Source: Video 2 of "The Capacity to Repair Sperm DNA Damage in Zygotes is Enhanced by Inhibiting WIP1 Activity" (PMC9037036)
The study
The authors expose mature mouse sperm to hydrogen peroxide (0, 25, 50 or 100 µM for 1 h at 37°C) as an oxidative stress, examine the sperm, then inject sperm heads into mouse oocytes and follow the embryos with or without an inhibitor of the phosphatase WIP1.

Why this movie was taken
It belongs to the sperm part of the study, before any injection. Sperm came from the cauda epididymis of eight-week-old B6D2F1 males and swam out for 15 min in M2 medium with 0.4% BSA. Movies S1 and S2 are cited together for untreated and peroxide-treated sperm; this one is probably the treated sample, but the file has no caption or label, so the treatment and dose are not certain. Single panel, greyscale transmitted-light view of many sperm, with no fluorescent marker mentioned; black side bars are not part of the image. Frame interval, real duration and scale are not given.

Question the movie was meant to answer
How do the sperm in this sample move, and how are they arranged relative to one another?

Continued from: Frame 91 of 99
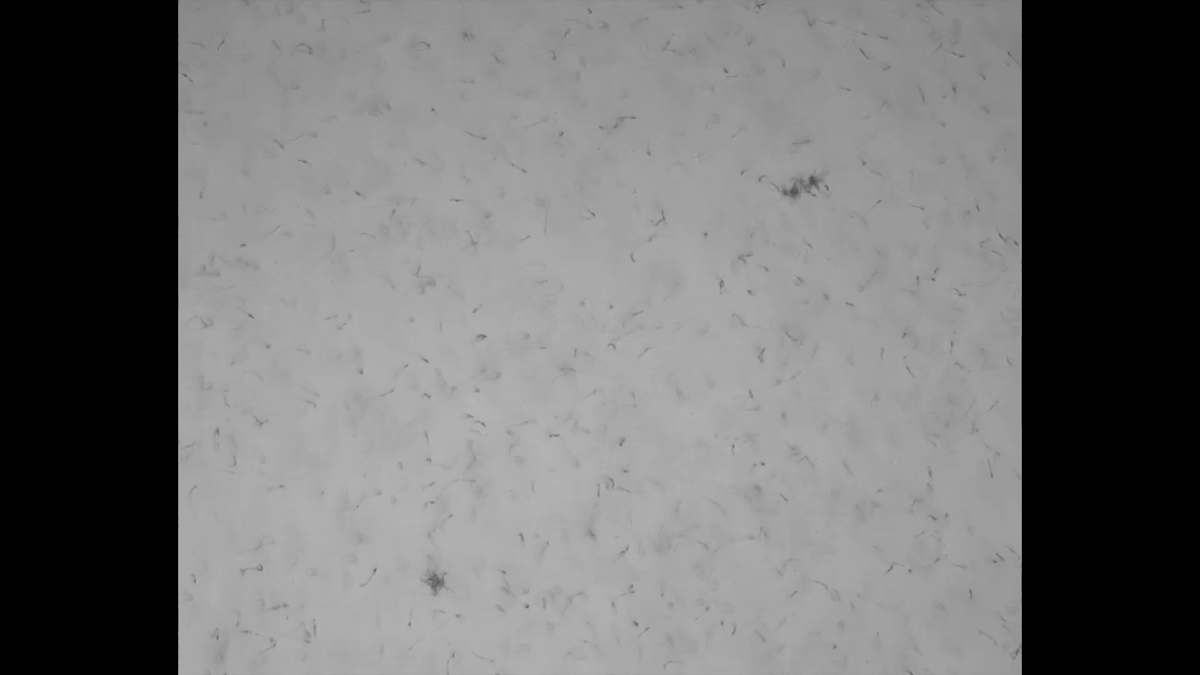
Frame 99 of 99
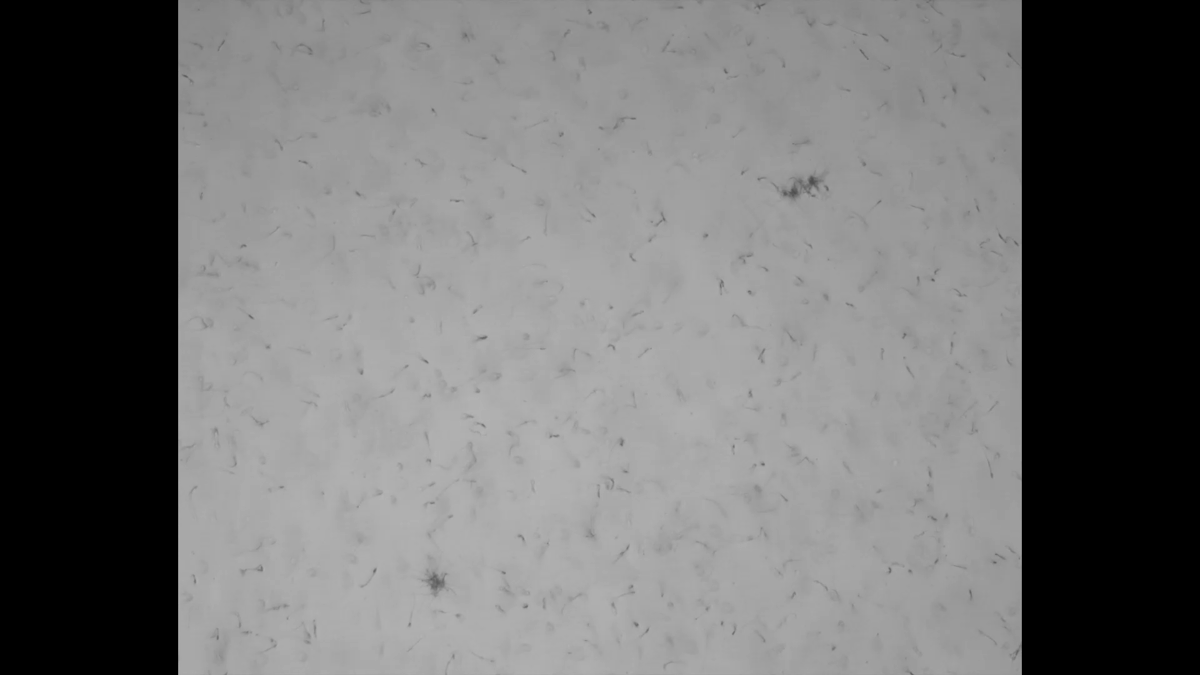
Nearly all of these sperm remain immotile to the end, and the last interval adds only small changes of pose. A cell left of centre goes from a compact, looped profile to a slimmer, straighter rod without leaving its place, and the cell beside the elongated clump unfolds from a hook. Their neighbours hold still, so single flagella unbending, or cells rolling around an attachment, are likelier than flow. The isolated cell near the clump stays compact throughout, as it did for several frames each time it folded, so this is probably the same pause in its slow cycle rather than a stop.

Both clumps finish with the same outlines and virtually the same positions, and no recognisable cell joins or leaves.

Across the movie, then, the sperm are mostly single and randomly oriented, with two stable aggregates and no progressive swimmer; five in six in-focus cells keep essentially the same shape. A minority bend slowly on the spot, some of them repeatedly, so a few axonemes probably retain dynein activity without a propulsive wave. Oxidative loss of ATP or damage to axonemal proteins would fit a peroxide-treated sample, and the companion movie shows sperm swimming vigorously. Without labels or a time scale the cause stays unproven, and the immotility says nothing direct about DNA damage.

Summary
Mouse sperm swim when axonemal dynein, fuelled by ATP, slides microtubules to send bending waves along the flagellum. In this sample that machinery is almost silent. Real times are unknown, so only frame numbers can be given. From frame 1 to frame 99 about five in six in-focus cells keep their shape and place, at several depths, apart from a shared drift of a small fraction of a cell length. A minority bend, roll or swivel slowly on the spot. An isolated cell near the elongated clump opens and folds repeatedly, extended near frames 28, 56 and 81 and compact near 13, 42, 66 and 91. Other cells bend at other times while neighbours stay still. Slow, recurring dynein activity in tethered cells is the likeliest explanation. A rosette and a larger elongated clump persist without recognisable recruitment, loss or tail beating. In the study's companion movie most cells beat and swim, and clump tails beat too. Peroxide damage would fit, but the treatment is unconfirmed.

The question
The movie answers this well for one field. Most sperm do not move, a few flex, turn or roll in place, and none travels. Most are single, scattered and randomly oriented, and two aggregates stay stable. The companion movie, with the same number of frames, sharpens the answer: about 60% of its cell profiles are unrecognisable in place by frame 25, against almost none here. If the frame rates match, as seems likely, sampling does not explain the stillness. Speeds and beat frequencies still cannot be measured without an interval and scale. The movie cannot show whether peroxide caused the immotility. Other work gives mixed expectations: 27 µM peroxide halved progressive motility in human sperm (PMC12190166), but one mouse study reported no significant motility loss at 0.1 to 1 mM (PMC3383764). It says nothing direct about DNA damage.

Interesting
First, both aggregates have dense centres with radiating processes, probably tails, and the elongated one looks like joined rosettes. The companion movie has more clumps, around eight or more, with beating tails, so clumping does not mark this sample; the silent tails do. Agglutinated bull sperm were more motile and viable than single ones (PMC7463926), so the clumps here may have formed while cells still swam. I am fairly sure of the contrast and unsure of the cause. Viability stains and clump counts across peroxide doses would test it.

Second, many immotile tails hold curves rather than lying straight. They may be locked in a rigor-like state with too little ATP for dynein to release, though stiffness or attachment is possible. My confidence is low. ATP assays, and adding ATP to demembranated sperm, could separate lost fuel from a damaged axoneme.

Third, a few cells cycle slowly: about every 27 frames in the cell near the clump and about every 19 in another, with no common phase among the moving cells. Flagella in the companion movie change shape from one image to the next, so at equal frame rates this is a much slower beat, perhaps an axoneme short of ATP. I am fairly sure of the recurrence, less sure that it is bending rather than rolling. High-speed imaging on non-stick surfaces, with killed sperm as controls, would distinguish them.

